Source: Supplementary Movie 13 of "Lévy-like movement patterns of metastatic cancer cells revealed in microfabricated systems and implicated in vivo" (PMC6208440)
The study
The authors film single metastatic and non-metastatic cancer cells on narrow adhesive lines, where motion is essentially one-dimensional, and analyse statistically how long each cell keeps going in one direction before it reverses.

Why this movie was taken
It is one of a set of long recordings made to follow individual cells for longer than the standard 16 h films. It shows MDA-MB-231 cells, a highly invasive human breast cancer line, with no inhibitor mentioned, on a laminin-coated micropatterned line 20 µm wide (CYTOO chip). Cells were labelled with the dye CellTracker Green CMFDA and imaged by confocal microscopy, 10X objective. The cell is displayed in blue on black; the track itself is not visible. A line drawn behind the cell is presumably its tracked path, coloured by the "Velocity X" bar (-0.051 to 0.090, units not printed); whether the blue of the cell also codes velocity is not stated. Single panel, one frame every 5 min, printed clock 0:00:00 to 39:55:00 (h:min:s). Scale bar 50 µm.

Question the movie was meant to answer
How does a single cell move along the line over about 40 h, and how far and how long does it travel between changes of direction?

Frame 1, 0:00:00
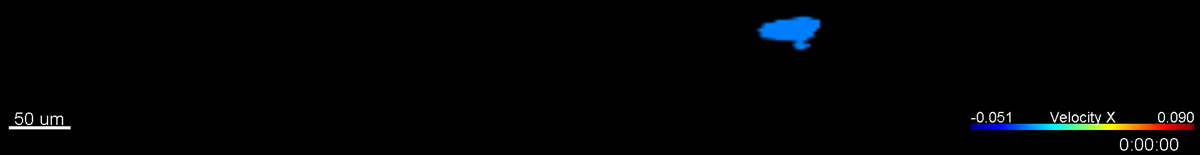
A single MDA-MB-231 breast cancer cell sits on a laminin line that leaves it only two ways to go. In cells of this kind, integrins (on laminin, mainly α3β1 and α6 types) grip the matrix. Rac-driven actin polymerisation pushes out a front, while RhoA and myosin II contract and release the rear. Actin flowing rearward from the front is thought to carry polarity factors to the back and so stabilise the direction. A reversal requires the old front to collapse and the opposite end to take over. The experiment asks how long one front keeps control, and how far it carries the cell, before that happens.

At the start the cell is attached and spread, roughly 50 µm long and about 20 µm across its body, so it probably fills the line's width and is stretched along it. One end is somewhat narrower, and a small lobe projects sideways near the broader end, perhaps a protrusion at the line's edge or a retracting piece of membrane. CMFDA fills the cytoplasm, so thin lamellipodia may go undetected and neither adhesions nor actin can be seen. No neighbour is visible to block or steer the cell. Its shape alone does not tell which end leads, and there is no track yet.

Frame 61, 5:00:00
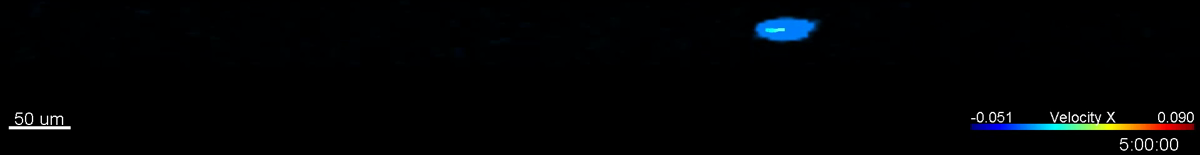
Over these 5 h neither end of the cell keeps control for long: it shuttles within about its own length and finishes only a few micrometres from where it began. The body first advances roughly 13 µm toward its initially narrower end, mostly within 1 h 40 min, while stretching to nearly 60 µm. It then nearly stalls until about 4:40. By 5:00 the leading end has pulled in about 13 µm, so the body has shifted back about 11 µm and shortened to about 50 µm, with the taper now at the opposite end and the short track trailing behind it.

The stall probably reflects two ends pulling against each other, with protrusion and adhesion too evenly matched for a stable rear to form. Contraction releasing the old front could then explain the shortening and return, though actin and myosin are not visible. Whether this becomes a sustained run is still open.

The side lobe separates within the first hour and stays in place while the cell shifts. It touches the cell again near 2:00, drops out of view, and shows once more at 4:05 in its original position, so it was more likely a shed fragment or debris beside the line than an active protrusion.

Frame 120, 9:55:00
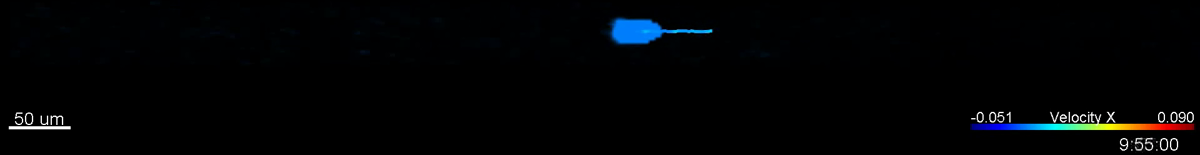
The cell now settles on one front and makes its first sustained run, but only after another reversal. It first carries on with the backward shift seen at 5:00 for about half an hour and 6 µm. It then turns and sets off away from its tapered end, which becomes the rear. Progress is slow until about 6:40, at 7-9 µm/h on average with a pause at 6:10-6:30, then rises to roughly 26 µm/h and close to 40 µm/h from about 8:00 to 9:55. The body covers about 120 µm, more than twice its length, with no turn-back visible after the start.

As the cell speeds up, it shortens from about 50 to 40 µm, with a blunt, broad front and a tapered rear. This fits a rear that releases promptly, probably through myosin contraction, rather than two ends pulling against each other. Faster actin flow could be reinforcing polarity, which in other cells links speed to persistence (PMC11062138); one run cannot test that.

The track line keeps only about the last 1 h 40 min, so it lengthens with speed and does not show the whole path.

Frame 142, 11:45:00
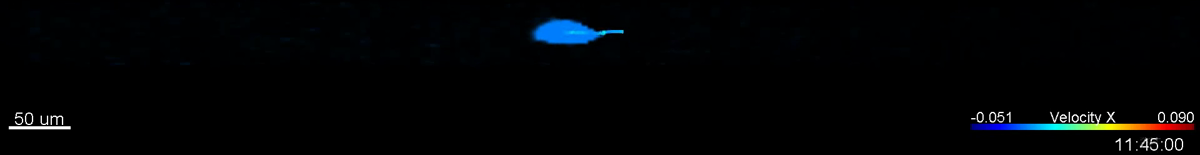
The same front stays in control: the cell adds about 57 µm at an average of roughly 30 µm/h, taking the run that began near 5:00 to about 175 µm in under 7 h, with no sustained reversal.

Front and rear do not stay in step. Between 10:30 and 10:50 the front advances about 9 µm while the rear hardly moves, stretching the cell from about 43 to 51 µm and slowing its centre. A short knot in the track there fits a brief stall. The rear then follows, and the body recovers to about 35-40 µm/h, ending about 54 µm long with a tapered rear. Probably rear adhesions held temporarily until tension and myosin contraction freed them. Because protrusion continued, polarity seems to have survived this hesitation, unlike the early tug-of-war.

The cell stays long after regaining speed, which weakens my earlier link between shortening and fast movement.

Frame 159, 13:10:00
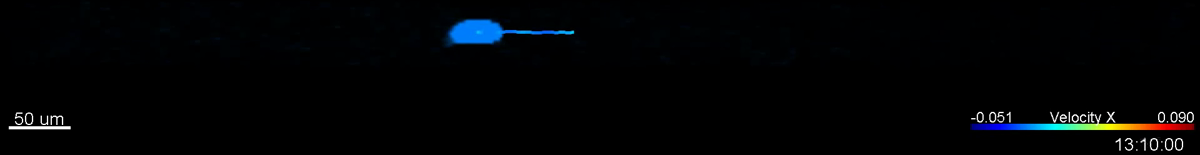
The cell frees its delayed rear and then makes its fastest advance so far, with the same front still in control. In the first 15 min the rear moves about 23 µm while the front gains only about 11 µm, so the cell shortens from about 54 to 45 µm and its long taper disappears. Rear adhesions probably gave way under the tension built up by stretching, helped by myosin contraction.

From 12:00 to 12:55 both ends move nearly together, and the body averages about 50-55 µm/h, slowing to about 35 µm/h by 13:10. The run reaches about 250 µm in just over 8 h, without a reversal.

Faint CMFDA fringes ahead of the dense body, clearest at 12:00, are probably thin lamellipodial cytoplasm, which would mark this end as the protruding one. Fast travel at 41-45 µm partly restores the link between compact shape and speed: prompt rear release may matter more than length itself.

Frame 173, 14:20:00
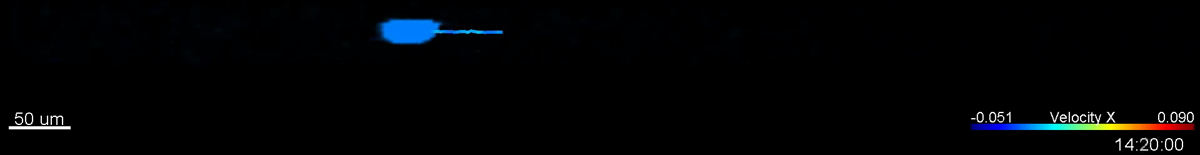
The cell keeps the same front in control and moves on by repeated cycles of stretching and rear release, adding about 53 µm at an average of roughly 45 µm/h. The run now reaches about 300 µm in just over 9 h, without a reversal.

The front advances fairly steadily, but the rear moves in steps. Between 13:45 and 13:55 the front gains about 7 µm while the rear holds and tapers, stretching the cell from about 47 to 57 µm. By 14:10 the rear has come forward about 16 µm, against 9 µm at the front, and the cell is back to about 49 µm. This repeats the 10:30-11:45 hold in a milder form. Rear adhesions probably resist until tension and myosin contraction free them, here within about 15 min. The limiting step thus looks like detachment rather than protrusion.

Faint CMFDA fringes recur ahead of the front at 13:35 and 13:45, supporting continued lamellipodial protrusion there; none is evident at the rear, so no competing front is apparent.

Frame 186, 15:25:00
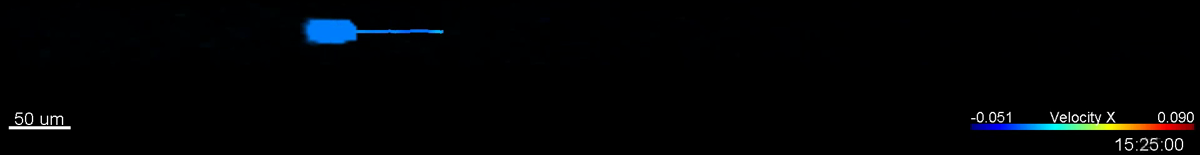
The cell has shifted from stepwise travel to mostly smooth gliding, and it is now moving faster than at any earlier point, with the same front still in control. It first completes a rear release: by 14:30 the rear moves about 14 µm against 7 µm at the front, shortening the cell from about 48 to 41 µm. From then on both ends advance nearly together at close to 60 µm/h. Length stays at 40-45 µm except at 15:10, when the rear holds briefly, tapers and lets the cell reach about 52 µm before coming in by 15:15. The body gains about 64 µm, taking the run to roughly 365 µm in about 10.5 h, without a reversal.

Rear adhesions are probably now detaching almost as fast as the front makes new ones, so little stretch builds up. The front itself also advances faster, so detachment alone may not set speed, as I suggested earlier; lower rear drag or faster actin assembly could contribute. Small projections and soft CMFDA fringes at the leading edge, clearest from 14:40 to 15:05, fit continued protrusion there. High speed during unbroken persistence is consistent with speed reinforcing polarity, but does not prove it.

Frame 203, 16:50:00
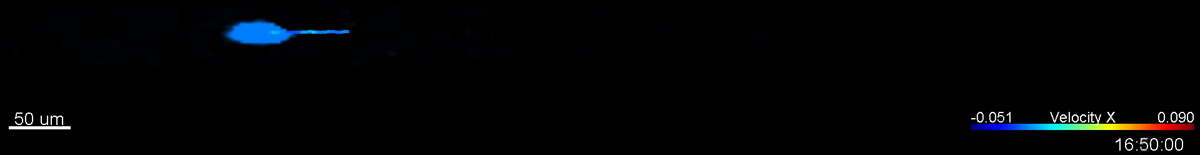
The cell loses its smooth gliding and returns to stick-and-release travel, in larger cycles than before, without changing direction. The front keeps advancing at about 42-50 µm/h, while the rear tapers and stays almost fixed until 15:55, stretching the cell from about 41 to 67 µm. By 16:10 the rear has jumped forward about 26 µm. It then holds again and gives way by 13 µm at 16:25. From there it spreads back about 9 µm as a narrow tail, stretching the cell to 65-68 µm by 16:35, and releases once more to leave it near 53 µm at 16:50. The velocity coding on the track agrees, showing slow points during the holds and a fast stretch at the first release.

Rear adhesions have probably strengthened or contraction weakened, so release waits until stretch builds tension. The back-spreading tail suggests that the rear can also protrude weakly, not only cling. The front slows only modestly from about 60 µm/h and hardly responds to each hold or release, so protrusion and detachment appear loosely coupled. CMFDA fringes at 16:10-16:20 again mark the leading end. Polarity survives the strain: the run reaches about 420 µm in just under 12 h.

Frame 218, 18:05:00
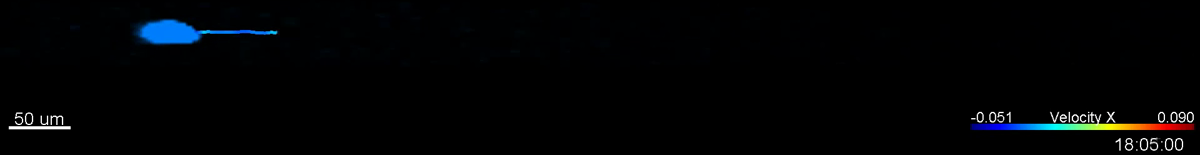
After one more, smaller rear hold, the cell returns mostly to gliding, with the same front still in control. From 17:10 to 17:20 the rear stays fixed and the cell stretches from about 44 to 53 µm; the rear then comes in about 18 µm by 17:25. The body averages roughly 60 µm/h to 17:30. From there until 17:50 both ends slow to about 35-40 µm/h with little stretching, and the track shows a slow point. The cell then surges at about 80 µm/h to 18:05, again with both ends moving and length reaching only about 49 µm.

At 17:50, irregular CMFDA fringes reach about 15 µm ahead of the dense body; by 18:05 the body has moved past where they ended. Thin lamellipodia probably spread and gripped laminin first, then contraction and cytoplasmic flow brought the body forward, so the apparent slowing of the front may partly reflect dim protrusion.

This pause differs from the earlier rear holds: protrusion and detachment look more tightly coupled here than at 15:55-16:50. The run reaches about 490 µm in just over 13 h.

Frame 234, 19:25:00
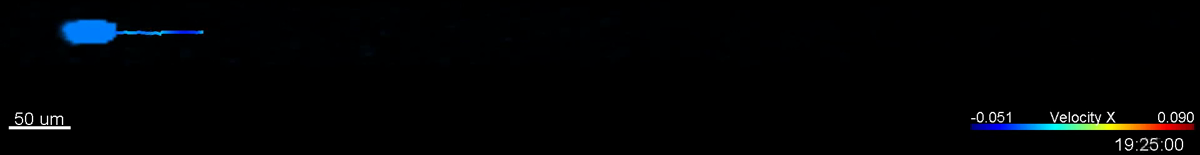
The cell ends its surge with a rear hold and short pause, then resumes travel in stretch-and-release cycles under the same front. It adds about 65 µm, at roughly 48 µm/h on average. Until 18:15 the front gains only about 7 µm while the rear tapers and stays behind, slightly spreading back, so the cell stretches from about 50 to 60 µm. By 18:20 the rear has come in about 13 µm. The front edge then looks sharp, without a CMFDA fringe, and the track shows a slow point. Rear drag and weakened protrusion probably both contributed to the pause.

By 18:30 a faint fringe extends about 8 µm ahead, and by 18:45 the body has passed that point, again suggesting that a thin lamellipodium leads and the body follows. The rear, held and tapered at 18:30, advances about 19 µm by 18:45, and after a milder stretch to 52 µm, about 23 µm between 19:10 and 19:25, leaving the cell blunt and 43 µm long. Stretch stays below the 67 µm seen earlier, so the rear probably releases at somewhat lower tension.

The run reaches about 555 µm in roughly 14.5 h. Only about 50 µm of imaged field remains ahead, so any turn there might reflect the line's end, if it lies there, rather than spontaneous polarity loss.

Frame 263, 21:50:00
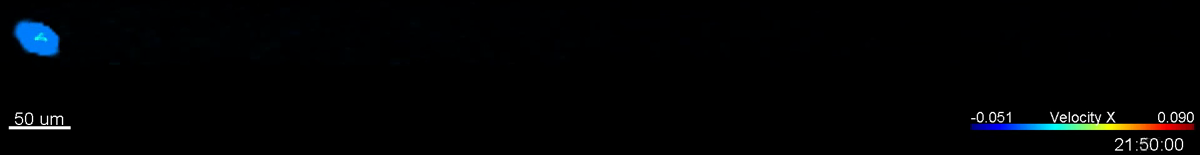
The long run ends here: the cell stops, and no front has yet taken over in the opposite direction. It first glides on at about 55 µm/h, then slows to about 35 µm/h, and reaches its limit by 20:15-20:20, taking the run to roughly 600 µm in just under 15 h. The leading edge then stays within a few micrometres of the same place until 21:50, while the body widens from about 20 to 26-28 µm and the track folds up within it.

That repeated limit suggests that the laminin ends there, so the lamellipodium can no longer form new adhesions. Spontaneous polarity loss is possible. A clipped view is unlikely, because the imaged field continues about 10 µm past the cell's edge. The widening past 20 µm hints at a broader adhesive area or overhanging membrane.

The old rear now extends backward twice and fails both times. It reaches out about 8 µm by 20:35 and withdraws by 20:55, then extends about 18 µm between 21:00 and 21:35, tapering to a faint CMFDA tip. It withdraws again by 21:50, leaving the cell compact, about 36 µm long. These are probably failed attempts at a new front: losing the old front's drive is not sufficient for reversal.

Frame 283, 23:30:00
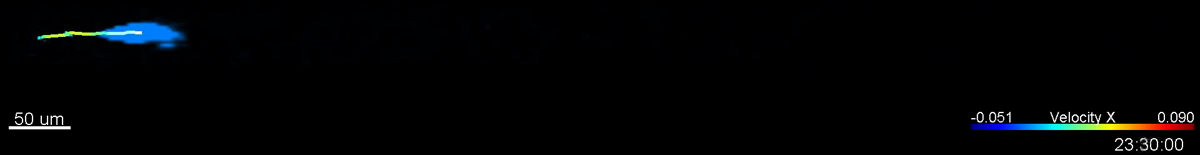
The cell completes its reversal: the end that failed as a front before 21:50 now takes control, nearly 2 h after the cell reached its limit. By 22:05 a CMFDA fringe extends about 12 µm from that end. By 22:10-22:15 the old front has already let go once and come in nearly 20 µm. It does not stay a rear, though: by 22:25 the body has narrowed and stretched to about 60-64 µm, and by 22:40 the old front has spread back about 14 µm as a taper, while the new front has slipped back a few micrometres and the track shows a small hook. The two ends are therefore still competing. The old front then gives way again, moving in about 34 µm by 22:55 and leaving the cell about 43 µm long. Probably myosin contraction and stored tension broke its remaining adhesions, turning it into a rear, although it still spreads back about 11 µm by 23:05 before releasing.

The body then averages about 70 µm/h, ending about 84 µm from its 21:50 position. Fringes up to 16 µm ahead are overtaken by dense cytoplasm, so a lamellipodium probably leads again. High speed soon after reversal suggests the stop reflected lost footing or polarity, not failing motility. By 23:30 the cell is stretched to about 65 µm again.

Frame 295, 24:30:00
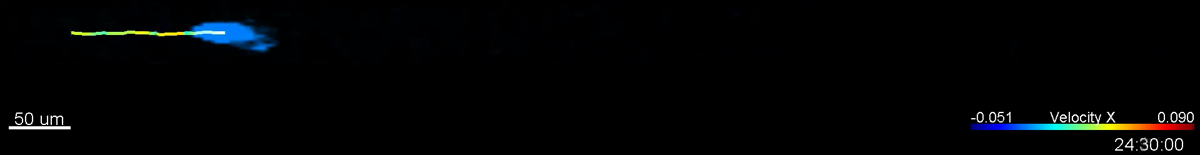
The cell keeps its new front and settles into an inchworm rhythm, with front and rear taking turns and a full cycle of roughly 20-25 min. The body gains about 67 µm, so the run since reversal reaches roughly 150 µm, but in bursts: about 11 µm from 23:40 to 23:50, then about 16 µm by 24:00 and almost nothing in the next 5 min.

The front leads each cycle. By 23:50 the CMFDA fringe reaches about 21 µm farther along the line while the rear barely moves. The rear then snaps in about 26 µm within one 5 min interval, with the front nearly still. This repeats at 24:20, and by 24:30 the front has reached out again. At 23:50 the fringe forms two brighter lobes about 20 µm apart, so the lamellipodium probably spans the laminin and grips best at its edges.

Stretch probably builds tension that frees the rear, coupling the two ends more closely than at 15:55-16:50. After the 23:55 release the rear edge spreads back about 12 µm by 24:10, so the rear can re-protrude briefly, but no rival front develops.

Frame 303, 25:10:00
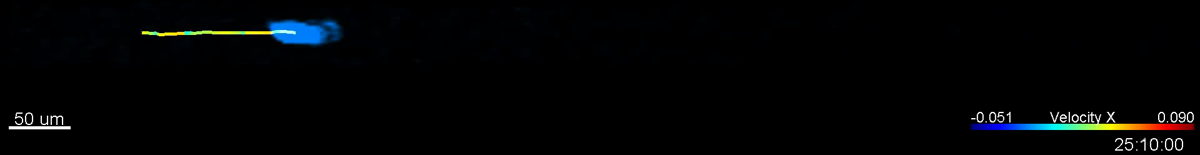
The cell keeps its front but the inchworm cycle becomes less regular, with the rear releasing in sudden jumps. The body gains about 57 µm, averaging about 85 µm/h, so the run since reversal passes 200 µm.

Until 24:45 the front edge gains only about 3 µm. The CMFDA fringe disappears and the front looks smooth and dense, while the body moves up about 17 µm. Protrusion probably paused while contraction and cytoplasmic flow filled the existing lamellipodium. A broad lobe then forms at the front by 24:50, about 14 µm farther on, and the rear snaps in about 24 µm by 24:55.

The rear next holds while the front spreads another 19 µm as a faint fan, stretching the cell to about 77 µm. By 25:10 the rear has advanced about 20 µm, against only about 2 µm at the front. The held rear at 25:05 tapers along one side, so its last adhesions probably lie near that edge of the laminin. No competing front appears, so polarity again survives the pause and the strain.

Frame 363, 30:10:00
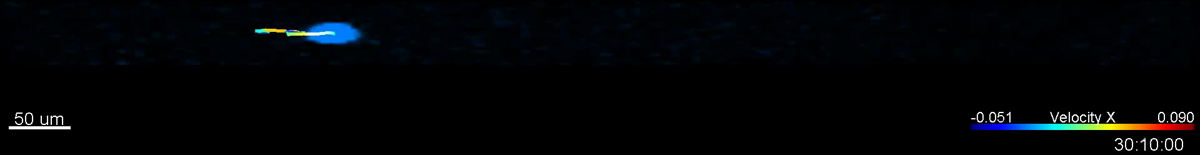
The cell's polarity becomes unstable: it reverses twice on open stretches of laminin, then advances more slowly in large stretch-and-release steps. Its body gains 15-28 µm more, ending the run at roughly 235 µm, and turns back near 25:40 as CMFDA fringes appear at the former rear. That new front carries it 110-120 µm, with the cell stretched to about 75 µm by 26:50, then also fails near 27:10. By 27:20 fringes spread from the opposite end again.

The second turn lies well over 100 µm short of the earlier limit, and the cell had crossed both turning points before, so the line's end is an unlikely cause. Rac-driven protrusion probably collapsed at one end and let the other take over.

From there the cell averages about 40 µm/h. Its rear holds until the cell is about 80 µm long at 28:25, then snaps in over 30 µm within 5 min; this repeats at 29:00. Progress is broken by back-steps of about 10 µm. At 29:25 the existing front itself collapses back about 20 µm while the rear hardly moves, so the front, not only a rival, is failing. Slower travel with weaker direction fits speed-persistence coupling, yet the faster run ended far sooner than the slower 15 h run.

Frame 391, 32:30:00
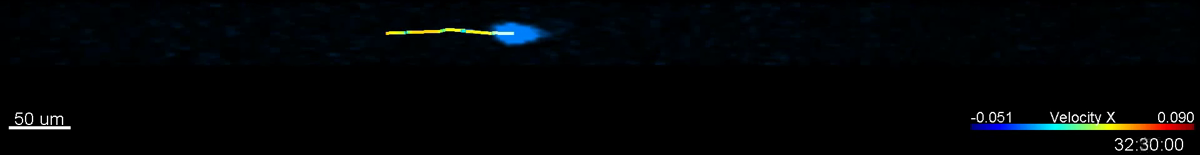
The cell regains stable direction: the front that kept losing ground now carries the body about 145 µm, with only one back-step. It averages roughly 75-80 µm/h until 30:55, then about 65 µm/h to 31:45, but the rear moves in jumps. By 31:15 the cell has stretched to about 54 µm; by 31:20 the rear has snapped in about 30 µm. Jumps of 23-28 µm follow at 31:35, 32:05 and 32:30, each leaving the cell compact, about 31-39 µm long. Rear adhesions probably hold until tension frees them, though at less stretch than in the 25:10-30:10 steps. At 30:35 a faint CMFDA fringe reaches about 15 µm ahead, and the body has passed that point by 30:55, again suggesting that a thin lamellipodium leads.

By 31:50 both ends slip back about 10 µm together, probably because the front lost part of its grip and recoiled; direction survives and the next rear jump restores progress. Speed and directional stability recover together, as expected if actin flow reinforces polarity, though which came first is unclear. The cell also moves well past where it turned before 26:00, strengthening the case that an internal polarity change, not a barrier, caused that reversal.

By 32:30 its front still tapers into a faint fringe, so protrusion probably continues and no rival front is evident.

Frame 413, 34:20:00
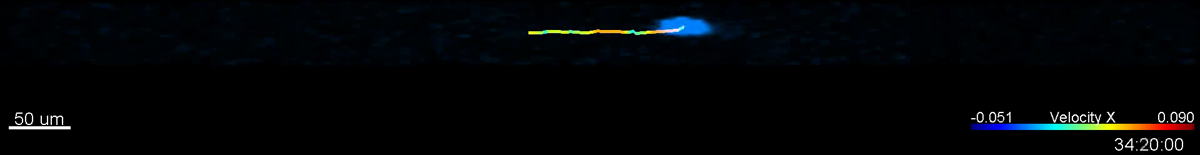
The cell stays under one front and recovers quickly from the slowing at 32:30. That slowing was therefore a brief pause rather than the start of lost polarity. The body gains about 138 µm at roughly 75 µm/h, taking the advance since 30:10 to about 280 µm with no further back-step.

Front and rear alternate. The front reaches out until 32:50, stretching the cell to about 51 µm. The rear then catches up in jumps until 33:25, leaving a compact body of about 31 µm with a faint CMFDA fringe some 10-18 µm ahead. By 33:45 dense cytoplasm has passed the fringe's end, and the velocity-coded track marks this as the fastest stretch, followed by a short slow point. Probably a lamellipodium gripped laminin first, and contraction with rear release then brought the body forward. The rear lags until 34:00, snaps in about 27 µm by 34:05, and then holds again to 34:20.

Such pauses now pass without a rival front, unlike before 30:10, so polarity probably tolerates short dips in speed once established.

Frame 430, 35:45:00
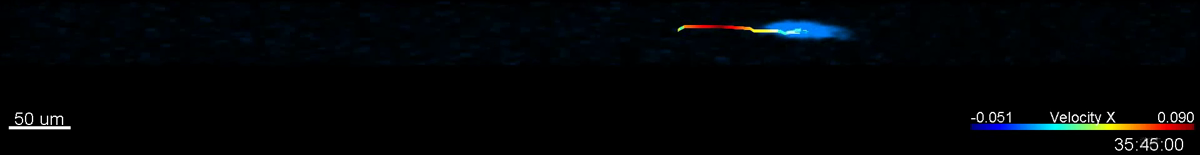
The cell makes its fastest sprint of the movie, then loses momentum and ends stretched between two spreading ends. Until 34:35 the body covers about 57 µm, nearly all of it in the first 10 min at over 300 µm/h, and the track reaches the top of its velocity scale. Both ends travel with little stretch, so rear adhesions probably let go almost at once, perhaps by recoil of stored tension. Faint CMFDA fringes still lie ahead at 34:35 and 34:50.

After one more step, the body pauses from 34:40 to 35:05 and then moves up about 17 µm by 35:10, bringing the advance since 30:10 to about 380 µm.

By 35:30 the rear has spread back about 12 µm while the front barely moves, and the body slips back a few micrometres. The front next gains about 10 µm, leaving the cell about 70 µm long, with its track folded. Unlike the earlier held rears, this one extends over 20 min, so a rival front is probably competing, as in the early tug-of-war. The pause at peak persistence shows that high speed does not guarantee lasting polarity; whether a reversal follows is open.

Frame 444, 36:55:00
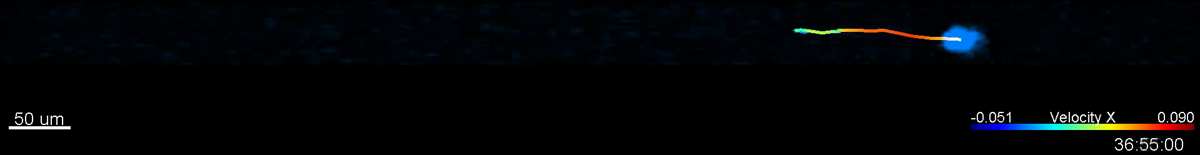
The cell resolves the contest at 35:45 without reversing: the existing front wins, and a hesitant restart becomes another sprint. Until 35:55 both ends hold and the body barely moves. By 36:10 the rear comes in about 40 µm against roughly 20-25 µm at the front, shortening the cell to about 50 µm. The rival end probably lost its adhesions to tension and contraction. A second stall to 36:20 includes a backward spread of the rear of about 12 µm, but a faint CMFDA fringe still reaches ahead, so the old front keeps protruding.

The body then advances at about 140 µm/h, nears 200 µm/h from 36:30 to 36:45, and slows to roughly 140 µm/h by 36:55, adding about 130 µm overall (about 510 µm since 30:10). As it speeds up, the cell becomes compact, 31-36 µm long, with the fringe still ahead of it. Polarity therefore survives two pauses, and fast travel again accompanies prompt rear release.

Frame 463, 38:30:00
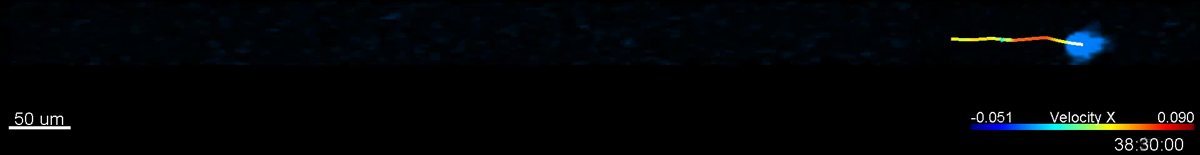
The cell goes through another full stall-and-sprint cycle under the same front. It first advances at about 130 µm/h to 37:10, then its body almost stops and, by 37:45, slips back a few micrometres. Its front creeps on as streaky CMFDA fringes while the rear spreads backward about 15 µm, leaving the cell narrow and about 55-60 µm long, or over 70 µm with its fringes, until 38:00.

By 38:15 the rear has come in about 42 µm against roughly 20 µm at the front. Probably tension and myosin contraction broke the rear adhesions, ending a mild tug-of-war. Recoil cannot explain the whole restart, because front and rear then travel together at about 120 µm/h, with the fringe still leading and length near 31-37 µm.

The advance since 30:10 reaches roughly 610 µm. The compact cell again spreads beyond 20 µm wide, perhaps with overhanging membrane. With some 70 µm of imaged field left ahead, a turn there would again be ambiguous.

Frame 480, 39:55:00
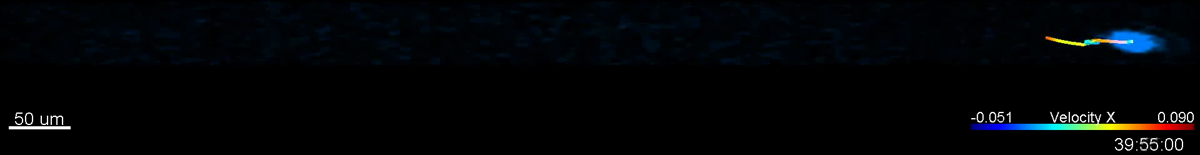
The cell repeats its stall-and-release cycle and is still under the same front when the movie ends. The body advances about 13 µm by 38:45, then stalls and slips back several micrometres. By 39:10 the rear has spread about 10 µm behind its 38:30 position and the cell is about 70 µm long with its fringes, yet streaky CMFDA fringes still extend the front. Between 39:25 and 39:40 the rear comes in about 32 µm against roughly 15 µm at the front, probably as tension and contraction break the rival end's adhesions. The body moves near 105 µm/h, then almost stops again by 39:55.

The advance since 30:10 reaches about 650 µm in just under 10 h, but the movie cuts it off, so its duration is a minimum. The film therefore shows two long runs, a middle one of about 235 µm and a brief reversal of 110-120 µm. The first long run was slower than the last, so in this cell speed alone does not predict persistence; whether the front survives each contest with the rear matters too.

